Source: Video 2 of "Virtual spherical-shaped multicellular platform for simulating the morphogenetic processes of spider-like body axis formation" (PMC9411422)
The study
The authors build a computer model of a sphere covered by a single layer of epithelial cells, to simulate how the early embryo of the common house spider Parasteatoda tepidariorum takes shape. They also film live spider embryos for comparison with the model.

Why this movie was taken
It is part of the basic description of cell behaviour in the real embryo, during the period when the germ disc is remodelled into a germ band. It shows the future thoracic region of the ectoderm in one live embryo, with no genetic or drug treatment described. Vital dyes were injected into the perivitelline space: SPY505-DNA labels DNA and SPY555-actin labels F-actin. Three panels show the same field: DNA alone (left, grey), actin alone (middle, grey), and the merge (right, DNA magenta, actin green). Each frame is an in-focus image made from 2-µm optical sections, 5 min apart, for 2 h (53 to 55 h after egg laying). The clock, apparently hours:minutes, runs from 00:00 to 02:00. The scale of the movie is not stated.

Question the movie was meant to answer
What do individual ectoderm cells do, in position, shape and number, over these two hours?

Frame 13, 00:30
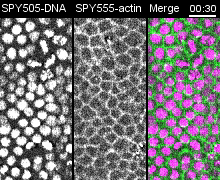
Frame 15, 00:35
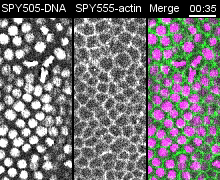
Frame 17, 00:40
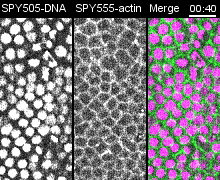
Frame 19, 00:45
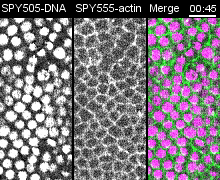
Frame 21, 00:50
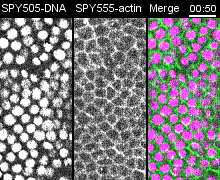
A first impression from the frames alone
Spindles seem to tilt out of the sheet and return to about their original in-plane direction. Seen: three cells show an edge-on bar, then a broad, round or perforated mass, then two separate DNA bodies. In each, the daughters lie roughly perpendicular to the bar seen before the mass broadened: near-upright bars gave side-by-side sisters (00:30-00:40 and 00:35-00:50), and the tilted bar of 01:15 gave sisters across it at 01:25. The notes describe the tilt but not this retained direction. Inference: the plate may rock about its own long axis while a cortical cue holds the division direction, rather than the spindle wandering and picking a direction late. Metaphase spindle rocking is known in other epithelia. The sample is very small, and 5-min sampling could hide rotation or confuse early anaphase with tilt.

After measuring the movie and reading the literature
Apparent spindle tilt is probably early anaphase
In one living spider embryo, dividing cells seem to tip their chromosome plate out of the tissue sheet and back, but in all seven cells with this round stage it came just before the chromosomes parted, so it is more simply the start of separation, although this movie cannot show depth to prove it.

One test comes first because it cannot be run: the movie is a focus-stacked projection, so plate tilt cannot be measured. What follows is the best reading of one embryo.

Dividing ectoderm cells do show the described sequence: an edge-on chromosome bar, then a round or perforated mass, and 5 min later two daughters lying across the old bar. It holds in the three named cells and in D, F, G and I, 7 of 8 divisions measured. Over all eight, the first daughter axis departs from perpendicular by 16 degrees on average and 32 at most.

What is not supported is that the plate tips out of the sheet and returns. In 7 of 7 cells the mass is the last image before two bodies, and 0 of 7 return to a bar. Bars are 2.06-2.70 times longer than wide, the masses 1.07-1.41. Two cells show what can fill this gap. D's plate thickens and becomes a dumbbell; E's bar opens directly into two parallel plates.

Timing agrees only roughly. Extrapolating separation back at the D and E rates predicts masses about 10-12.5 px wide in A, B, C and I, which measure 11.2-12.1. It overpredicts G (about 13, measured 10.1) and F (about 15, measured 9.8). Sister distance also levels off near 14-17 px, so a constant rate is an approximation. If F was in early anaphase its sets moved about 3 px/min, so a tilt and very fast recovery within 5 min is unlikely rather than impossible.

Shape cannot decide. A simulated tilted disc, blurred and clipped like these images, reproduces the size of the masses and the same trade of length for width. The DNA panel is heavily clipped, most masses show no two plates, and the holes in B and G could be a face-on rosette. An oblique start to anaphase also remains possible.

If the masses are early anaphase, the retained direction needs no cortical memory: sister sets move along the normal of their plate. No cortical cue was tested here. True spindle tilt has been measured in the Drosophila wing disc (PMC4958339), and in-plane rotation and oscillation in Xenopus (PMC5839792).

The source paper shows these same divisions in Figure 1E, numbering D and E as cells 2 and 3, and says only 'variously oriented'. Figure 1D omits these times. All four other movies were opened; none resolves chromosomes.

I commit to ordinary early anaphase at about 80%. The image sequence is real; its meaning is probably ordinary.

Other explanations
(1) The plate tilts about its own long axis and returns (first reader), about 9%. For: round, sometimes perforated masses; simulation shows a tilted disc can look like this. Against: return to a bar seen in 0 of 7; levelling, anaphase onset and separation to 12-18 px must all fit in one 5-min interval. F shows that, even on my reading, sets may move about 3 px/min, so this squeeze is tight, not impossible.
(2) Anaphase begins with the spindle partly oblique and levels as it elongates, about 9%. For: would explain unresolved plates and the holes in B and G. Against: nothing excludes it; no positive evidence.
(3) Late prometaphase ring, about 1%. For: prometaphase masses are of similar size (12-13.8 x 8.6-10.2 px). Against: in 7 of 7 it follows a bar.
(4) Focus-stacking artefact creating the stage, about 1%. It may make small holes, but not an ordered stage in seven cells.

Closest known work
Nearest: PMC4958339 (opened; Drosophila wing disc). Centrosome angles to the tissue plane vary widely early, orient about halfway from nuclear envelope breakdown to anaphase, and divisions end planar. Same question; differs in resolving z and poles, so it measures true tilt. PMC5839792 (opened; Xenopus epithelium, citing Larson and Bement 2017): metaphase spindles rotate, then oscillate before anaphase; measured in-plane with tubulin. PMC11165716 (passages opened; Drosophila embryo): division orientation can be reset in metaphase and the cell long axis also rotates in anaphase. PMC9411422 (source, opened): same divisions, no orientation analysis. Hemmi et al. 2018 was not found by search and not read. Spider searches returned no title on spindle tilt. What is left as new: nothing beyond 8 sister-axis measurements in one spider embryo.

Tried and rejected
- Area: I expected a face-on disc of 160-230 px2 against about 92 measured. The blurred, clipped simulation gave about 80-145 px2 for tilt (60-90 deg) and about 64-93 for anaphase, so shape and area were dropped.
- Brightness: masses are not dimmer than bars, but clipping and focus stacking make this uninformative.
- Two-peak profiles: clear only in E, partly in B; G's dip picks no axis.
- Constant separation rate: weakened by F, G and the levelling-off of sister distance.
- Automatic shapes failed where nuclei touched (B mass at threshold 150, a sister of E, bar of I, early G and J); higher threshold or peak positions used.
- Two further cells, J and H, were too dim or merged to count. J runs wide bar, oblong 12.1 x 8.2, sisters 12 px apart; H runs bar, bar, then two dim patches.
- D's sister axis turns about 25-30 deg between dumbbell and 00:50, so direction is not perfectly held after anaphase; one cell.

